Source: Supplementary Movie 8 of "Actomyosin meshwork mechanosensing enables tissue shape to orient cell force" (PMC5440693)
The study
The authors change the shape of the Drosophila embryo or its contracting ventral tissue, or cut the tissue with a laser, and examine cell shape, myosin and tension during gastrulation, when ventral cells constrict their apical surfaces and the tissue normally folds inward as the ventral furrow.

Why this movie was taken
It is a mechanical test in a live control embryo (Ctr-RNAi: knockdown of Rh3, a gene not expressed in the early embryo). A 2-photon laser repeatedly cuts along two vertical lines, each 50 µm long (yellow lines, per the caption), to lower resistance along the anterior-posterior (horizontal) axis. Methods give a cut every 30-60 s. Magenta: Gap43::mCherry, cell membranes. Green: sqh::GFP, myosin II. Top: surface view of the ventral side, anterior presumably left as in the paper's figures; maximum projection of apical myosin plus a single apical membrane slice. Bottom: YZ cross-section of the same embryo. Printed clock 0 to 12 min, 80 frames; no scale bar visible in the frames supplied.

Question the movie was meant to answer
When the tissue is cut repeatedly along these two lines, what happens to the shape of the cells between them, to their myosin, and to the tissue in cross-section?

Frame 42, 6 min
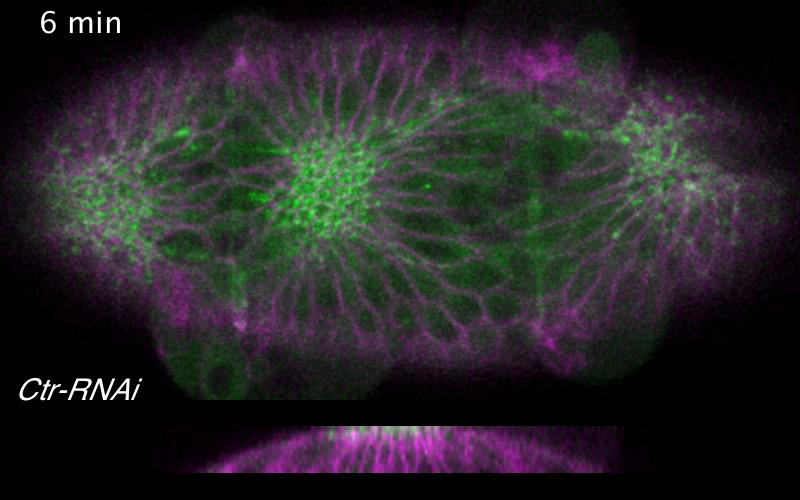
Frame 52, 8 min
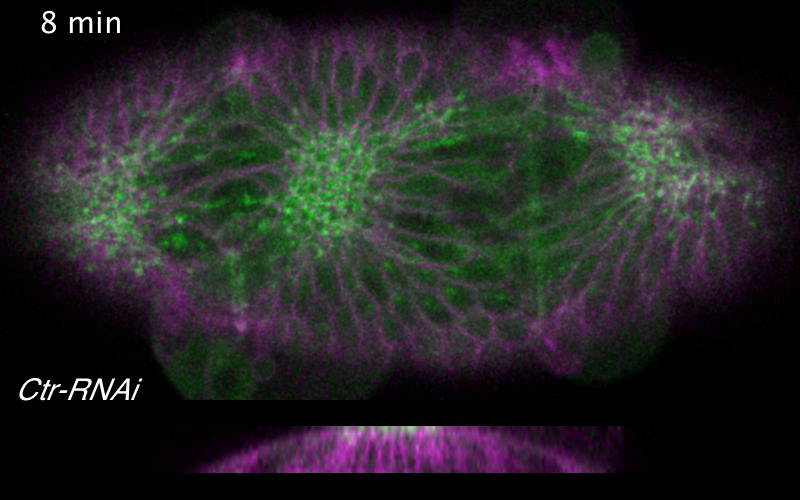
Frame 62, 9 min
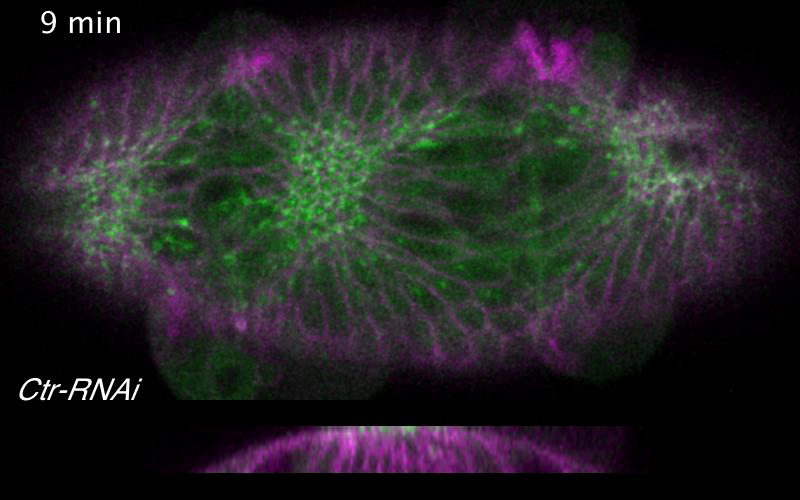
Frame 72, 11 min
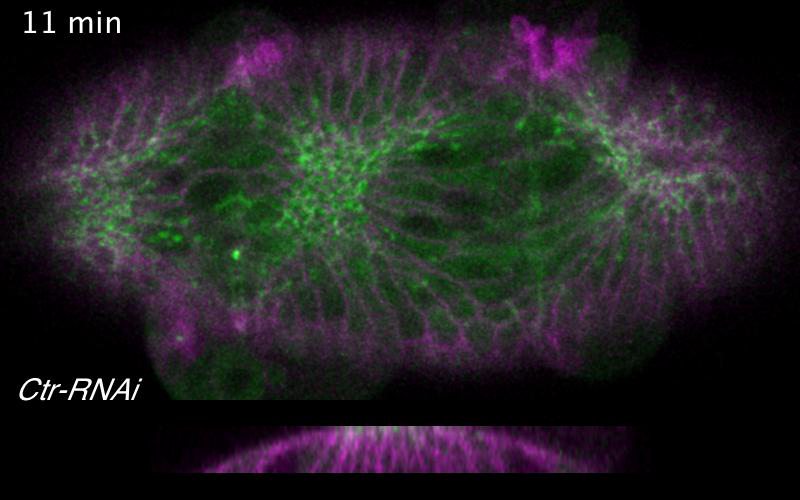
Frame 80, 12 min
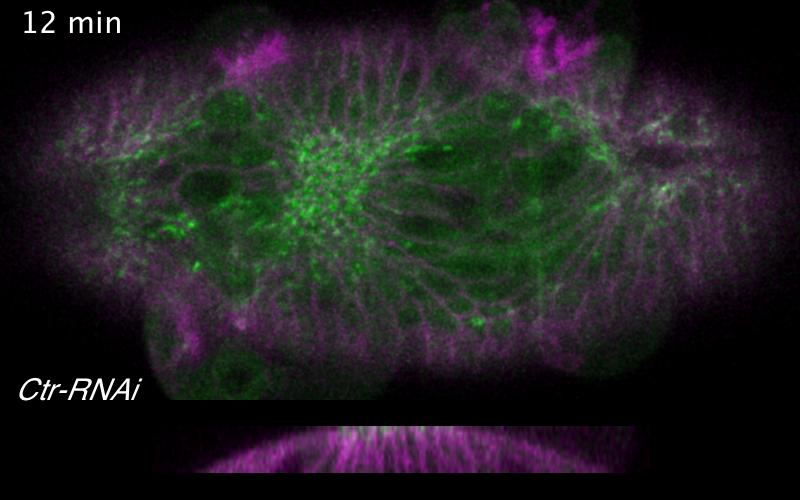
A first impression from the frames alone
One tissue, two outcomes: a midline gap opens in the posterior group while the more compact central patch stays at the surface. Frames show a dark notch opening between two sqh-rich arms in the posterior group from about 9 min. It narrows to a slit near 11 min and is dark again at 12 min. Over the same period the central patch keeps its dense sqh and nearly round outline, and the cross-section stays convex. From the earlier notes, uncut control furrows first appear as end notches. Inference: a constricting group may fold only if it keeps a load-bearing attachment along the length of the embryo, which the posterior group still has on its pole side. If so, myosin level and degree of constriction do not by themselves predict folding. The reopening means a tear or a tilt remains possible.

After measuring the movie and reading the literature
Uncut ends sink; the cut-off middle does not
In one fly embryo cut repeatedly along two lines, the tissue outside the cuts darkens along its midline at both ends as if starting to fold inward, while the strongly contracted tissue between the cuts stays at the surface until the movie ends.

What is missing comes first: no cross-section passes through the outer tissue, no single-cut embryo is available, and the only comparable movie does not repeat the effect (0 of 1). The result below is one embryo.

When ventral cells of the fly embryo contract, the strip normally folds inward. Here two vertical lines were cut repeatedly, leaving a central patch with uncut mesoderm outside. The first reader saw a gap open in the posterior outer tissue while the centre stayed up.

The gap is seen. It starts as a notch by frames 42-52, is clear in both channels from about frame 58, narrows, partly fills with membrane signal and darkens again at frames 79-80. The anterior outer tissue also darkens along its midline at the very end, by 36-41% from frame 76 to 80. A ratio map places strong losses at the two midline ends and almost nowhere between, and the outline is stable. So 2 of 2 outer groups darken and 0 of 1 centre does. Because the anterior change lasts only two to three frames, a contribution from focus remains possible. True tears in this paper look different, with stretched cell outlines inside.

The centre keeps dense myosin, though it declines about 20%, and its clipped cross-section does not become concave. It stalls at about 22-25 µm wide, against about 12 µm or less in the control centre at folding.

The uncut control also shows end notches first and closes in the middle one to two minutes later. I read the outer gaps as ordinary furrow formation in uncut mesoderm that continues beyond the field. That dark means deep is inference.

Why the centre fails is untested. Lost lengthwise anchorage fits the embryo-scale buckling model, in which tissue between two fixed points still furrows. Cut damage, delay, the wider and rounder shape of the centre, and the greater sensitivity of curved field edges are not excluded. Light-activated squares fold elsewhere without a long axis, which speaks against a general rule.

The movie caption already says the treatment 'prevents furrow invagination'; Figure 4g-h covers only central cells to about 6 min. What remains new is the unreported internal comparison with the outer ends, in a single embryo. Reslices of the original stack, a longer film and single-cut embryos would decide.

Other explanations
(a) Damage and slack: wounds, blebs and dilated cells flank the centre and may stop folding without any role for lengthwise tension. Against: its cells keep constricting and keep myosin. About 25%; not separable here.
(b) Delay only: the film ends at 12 min and the anterior end darkens only at frames 79-80. About 20%.
(c) Unequal sensitivity: at the ends of the imaged cap (about 170 µm, not the poles) the surface curves away, so a small sinking darkens sooner; control ends also go dark first. Against: the control centre soon follows. About 15% as the main cause of the contrast.
(d) Tear: about 7%. In Movie 4, control arm-RNAi tears are round openings in the myosin with stretched Gap43 cell outlines still visible inside; the posterior gap at frames 58-66 is dark in both channels without such outlines, and membrane signal fills it at frames 72-78. No reslice, so not excluded.
(e) Focal shift or tilt: about 7% for the whole effect. Rims are stable and both ends dim together. The last two to three frames alone could be partly focal, since both curved ends would respond most.

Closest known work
PMC9187723 (passages opened; Fierling 2022, cites the source) is nearest. It proposes that the polar caps anchor a contractile midline that indents like a cheese-cutter wire; tissue between two fixed cauterized points still furrows, and repeated ablation of the ventral actomyosin network keeps ventral cells at the surface. It differs in reporting that the furrow forms first in the mid region of gel-embedded embryos, not at the ends. Left as new: a constricted, twice-cut patch that does not fold beside uncut ends that appear to, in the same embryo (n=1).
PMC5440693 (source, passages opened): same embryo; cut centre does not invaginate; outer groups not described.
PMC6006163 (passages opened; optogenetic RhoGEF2): square regions constrict isotropically; circles, triangles and squares leave the imaging plane within about 5 min, against a general need for one-axis anchorage.
PMC8896829 (passages opened; Guo 2022): early loss of contractility blocks folding, later loss does not; contractility, not attachment, is changed.
PMC9081377 (abstract opening only): role of the lateral ectoderm, which cuts could disturb.

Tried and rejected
Whole-embryo focal drift or tilt: unlikely from stable rims and a ratio map with losses only at the two ends. Bleaching or repeated frames: no. Posterior-only effect: rejected, the anterior follows. Repeat in Movie 9: negative; weak evidence, because its field is narrower and the control centre also lacks a valley at about 12 µm width (frame 28). Tear: compared with true tears in Movie 4 and judged unlikely. The valley detector finds the control's end notches but is unspecific in textured patches (central ratios 0.5-0.7 reflect cell-scale holes; it also falls to 0.37 in Movie 9 at frame 43 with no gap), and its anterior value at frame 80 is only 0.51/0.43, so it does not decide those cases alone. Posterior band width was noisy, 13-22 µm. Movies 5 and 6 differ in design.

